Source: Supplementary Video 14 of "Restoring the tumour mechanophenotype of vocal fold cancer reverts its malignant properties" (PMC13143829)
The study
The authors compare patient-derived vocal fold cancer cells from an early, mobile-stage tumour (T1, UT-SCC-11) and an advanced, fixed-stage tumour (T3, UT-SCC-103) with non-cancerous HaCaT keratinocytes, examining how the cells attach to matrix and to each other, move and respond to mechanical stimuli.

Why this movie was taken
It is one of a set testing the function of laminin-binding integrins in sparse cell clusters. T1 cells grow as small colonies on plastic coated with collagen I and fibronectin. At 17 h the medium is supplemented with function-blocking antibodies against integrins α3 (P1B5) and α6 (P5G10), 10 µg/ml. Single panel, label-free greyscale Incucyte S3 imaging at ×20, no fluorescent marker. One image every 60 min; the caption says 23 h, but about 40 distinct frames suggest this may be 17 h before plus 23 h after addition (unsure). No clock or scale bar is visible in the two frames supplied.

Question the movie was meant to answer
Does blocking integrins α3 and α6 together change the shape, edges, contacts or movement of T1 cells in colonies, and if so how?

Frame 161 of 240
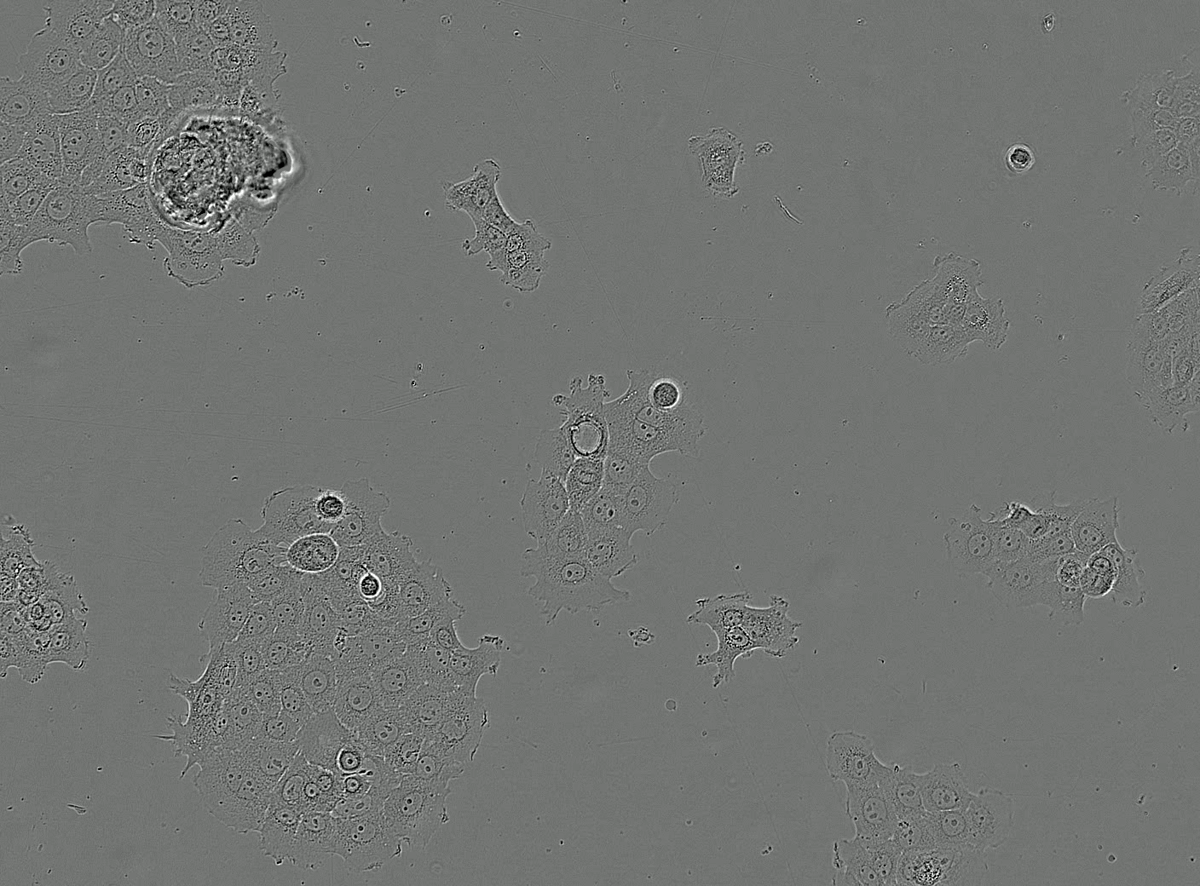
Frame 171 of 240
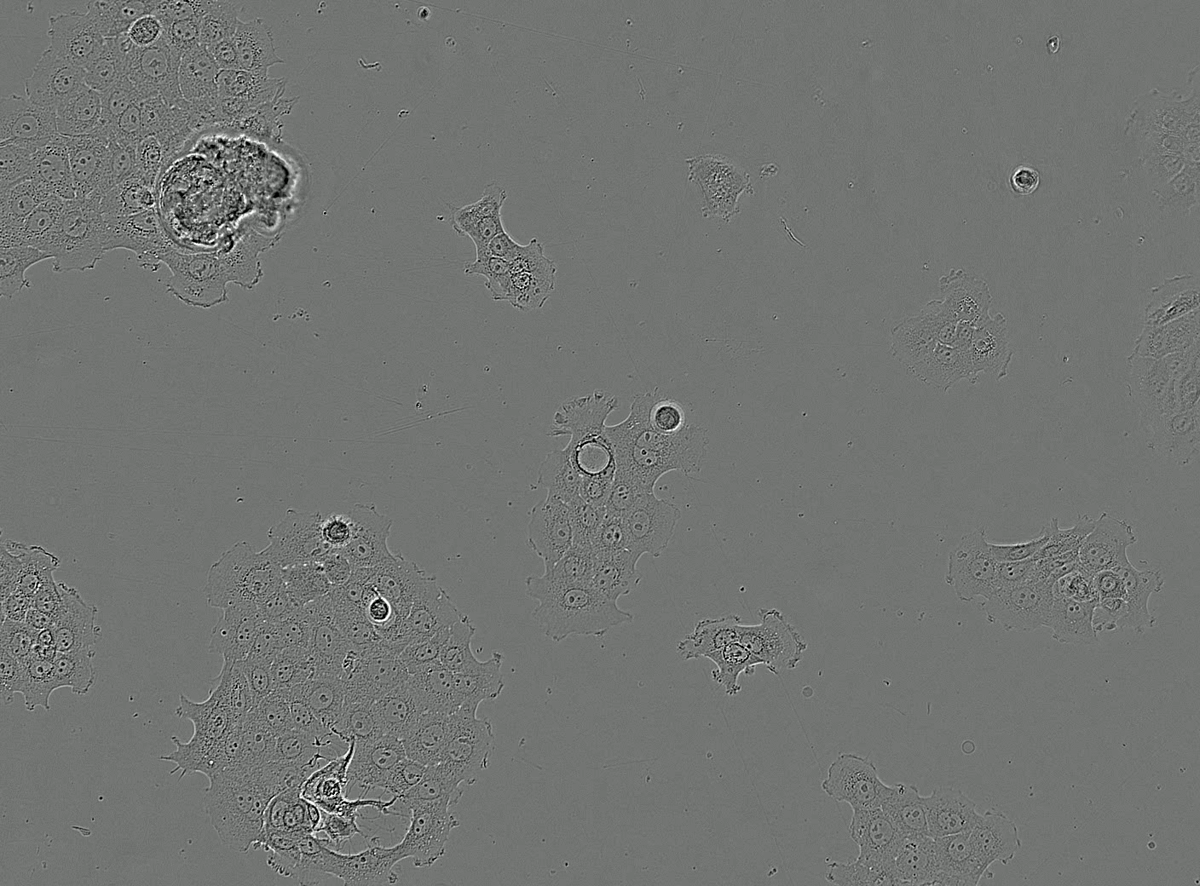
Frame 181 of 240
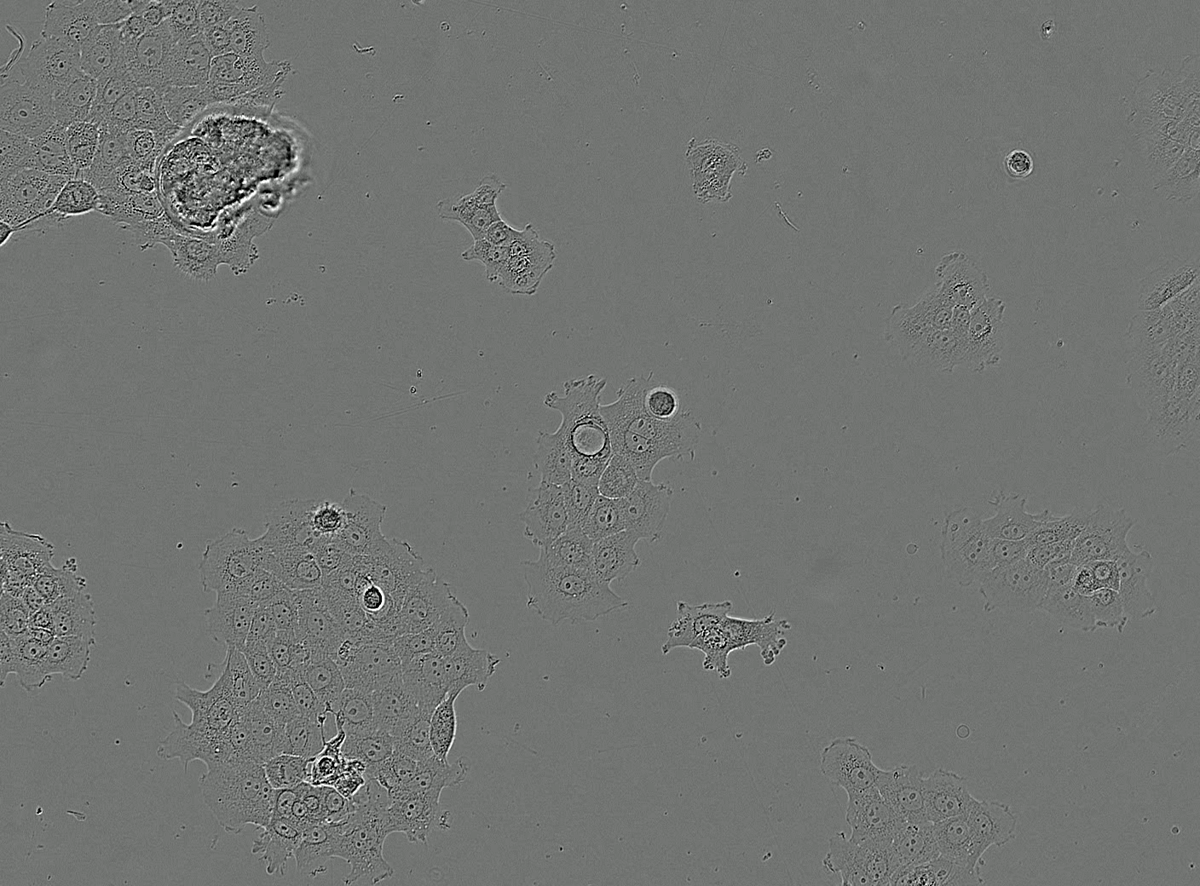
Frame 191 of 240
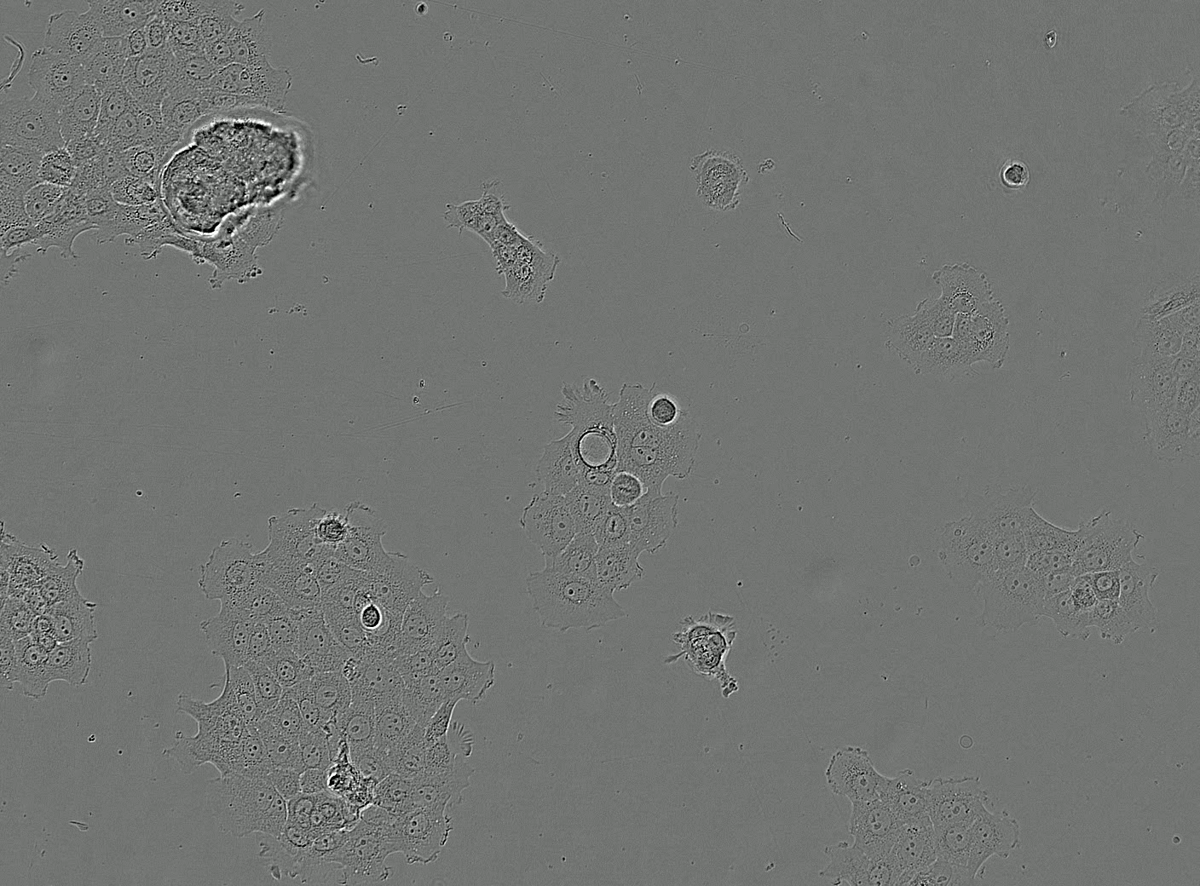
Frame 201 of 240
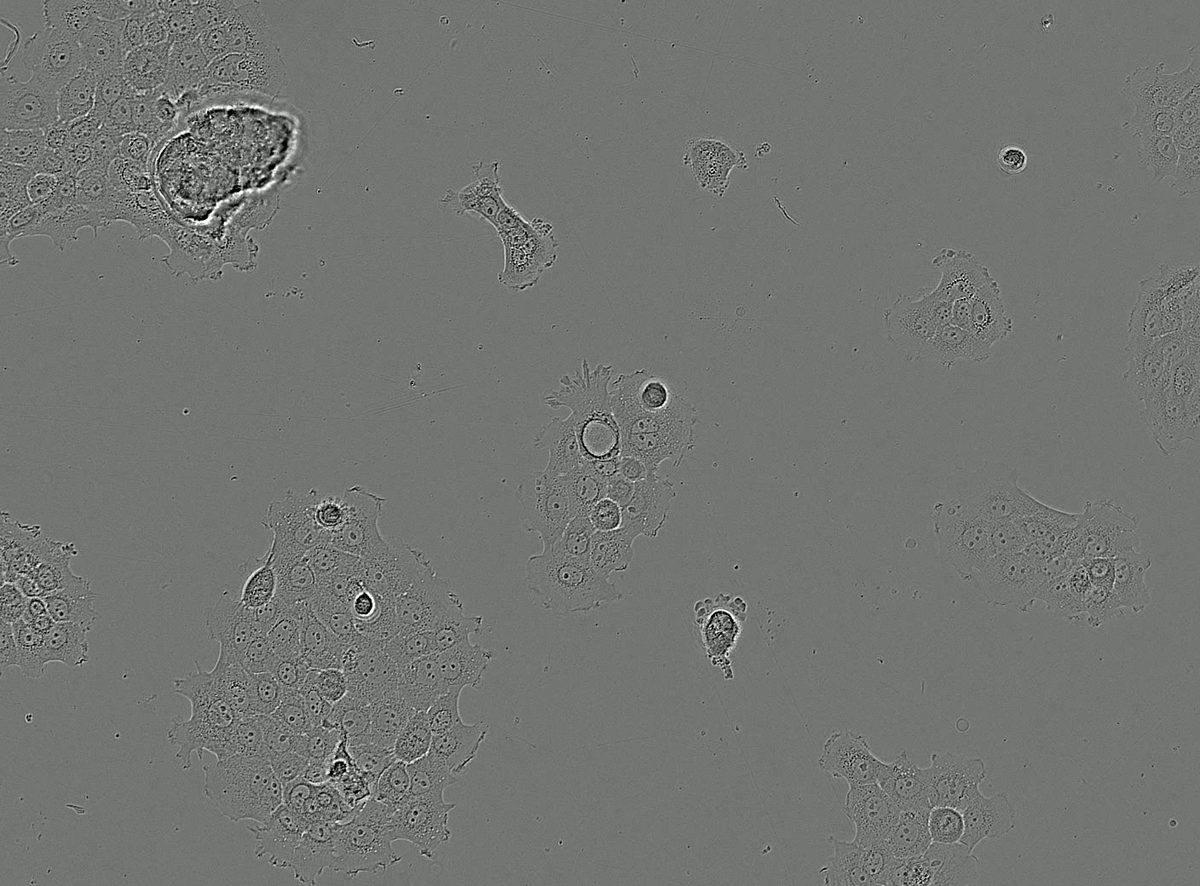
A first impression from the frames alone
Previously unsynchronised edges adopt one arc-and-corner state together and hold it. Seen: before 161 neighbouring colonies show lamellae, combs and fingers at different times. At 161 many separate colonies show concave arcs between pointed corners, and arcs persist through 221 while individual corners and fingers change. Established: arcs between anchors reflect a balance of line tension and surface contraction. Inference: blockade may remove distributed laminin grip and leave discrete collagen/fibronectin anchors, with loss of variation between colonies as the strongest signature. Focus and medium also change at this step.

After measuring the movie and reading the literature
Colony edges scallop after laminin-receptor antibodies
In one field, scalloped edges were detected on 8 of 11 early vocal-fold cancer colonies in the first hourly image after antibodies to two laminin receptors were added, against 2 of 10 just before; three measured colonies shrank by 19-26%, but the colonies did not become alike and no IgG colony movie shows what the medium change alone does.

What is missing comes first: no IgG or plain-medium movie of sparse colonies is listed, so the antibody cannot be fully separated from the medium change.

Early-stage vocal fold cancer cells grow here as flat colonies fringed by thin, shifting lamellae. The movie holds 23 hourly images, and medium is disturbed at image 17 (frame 161), when antibodies to integrins α3 and α6 were due. In that interval the skirts withdraw, leaving a sharp margin of inward curves between corners. Colonies with a detected arc go from 2 of 10 to 8 of 11. Concave arc length per 1000 pixels of margin rises from 8.0 (16 images, maximum 18.7) to 31.6 (7 images, minimum 24.5); convex arcs do not step. Three of three measured colonies lose 19-26% of their area, an upper estimate because debris inflated earlier values.

Focus is an unlikely cause: early images are about as sharp but have few arcs, and equal smoothing keeps the separation. The rise appears in 3 of 3 anti-α3α6 movies, one field each. Handling is harder to dismiss. Two of two opened anti-E-cadherin movies also rise, about 2.9-fold, against 10.4, 7.2 and 3.8-fold for T1, normal and advanced cells with anti-α3α6. There colonies scatter and covered area does not fall, but E-cadherin block also removes the cohesion that colony-wide arcs need.

The first reading's strongest claim fails. Colonies do not become alike: the spread between them rises, and detected arcs fall to 5-6 of 11 later, a minimum because recall is low. A shared onset is what one addition gives under hourly sampling. The three-cell cluster rounds up. Normal cells return to baseline, and T3 cells partly relax toward a baseline that already had many arcs.

The best account, at 0.7, is that the antibodies withdraw the lamella and colony tension hangs the edge between remaining attachments. Arcs between anchors are the established result of line tension balanced by surface tension. Laminin as the lost ligand, collagen or fibronectin anchors, and tension itself are untested.

The source paper already reports retraction of junctional and edge lamellipodia in all three lines, and the opposite effect of E-cadherin block. Fig. 3 and Extended Data Fig. 4 do not show sparse-colony edges. What remains new is the scalloped shape, its measured size, and a single-field hint that T1 recovers less than normal cells.

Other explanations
1. Focus or contrast reveals pre-existing arcs. For: image SD rises 10.8 to 14.0 at image 17; the detector is focus-sensitive (blurring plus noise gave 29.7-65.7, mostly above unblurred values). Against: images 1-4 are about as sharp (SD 13.3-16.1) with few arcs (raw 5.1-11.8); equal smoothing of all frames keeps the separation; areas fall; the T1 anti-E-cadherin movie sharpens more (11.0 to 19.5) and its raw score at the step stays in its earlier range (8.6; earlier max 12.9), though it later reaches 23.2. Main cause 0.05.
2. Medium change, cooling or handling. For: debris cleared; anti-E-cadherin movies rise about 2.9-fold smoothed (T1 6.9 to 20.6, T3 10.3 to 28.2) against 10.4, 7.2 and 3.8-fold for T1, NC, T3 with anti-α3α6 (relative to images 13-16); NC recovers, T3 partly relaxes; T3 movies start with many arcs. Against: anti-E-cadherin shows no cohesive shrinkage; T1 arcs last 6 h. E-cadherin block dissolves colonies, so it is an imperfect control. Main cause 0.2; a contribution is likely.
3. More cell-cell cohesion or contractility rather than lost matrix grip. For: NC cells gather into compact groups within an hour. Not separable without traction or adhesion markers. 0.2, overlapping with the main account.
4. True synchronisation with loss of between-colony variation. Common onset is expected from one shared addition sampled hourly; between-colony SD rises. Rejected.

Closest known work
Nearest: PMC13143829 (source, opened), same movie; lamellipodial retraction in all lines already reported. Left as new: arc-and-corner shape, its size and time course.
PMC8391736 (opened): concave circular actin arcs between adhesion sites of U2OS cells on structured substrates, radius = line tension / surface tension, citing earlier work. Same geometry; single cells on patterns, no laminin-receptor block.
PMC8784505 (opened): JAM-A complexes with α3β1 and regulates cryptic lamellipodia and collective migration of MDCK; α3 knockdown tested on migration. Same receptor-lamellipodium link; no free-edge arcs in passages read.
PMC13286361 (abstract only): combined α3/α6 mutants in zebrafish lateral line impair migration but INCREASE protrusive activity, opposite in sign.
PMC3341393 (abstract only): laminin-332 deposited by keratinocytes and their adhesion to it.

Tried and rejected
Two segmentations swallowed debris haloes and were too coarse for boundary curvature; replaced by circle fits to margin ridges plus areas. Registration across the medium change was unreliable, so persistence of individual arcs and cell speed were not measured. Central and three-cell entries at frame 125 picked one wrong merged object (56925 px) and were discarded. T1 IgG is a confluent monolayer. Loss of variance tested and rejected.
Against the reading: smoothed rise in both anti-E-cadherin movies; T1 anti-E-cadherin raw score reaching 23.2, close to T1 anti-α3α6 (28.5 at image 23); raw T3 anti-α3α6 ranges overlap (before max 37.7, after min 32.8); raw NC ends at its earlier maximum (11.4); detected T1 colonies with arcs fall from 8/11 to 5-6/11. Arc radius (raw median 19.5 px) not converted: no scale bar.

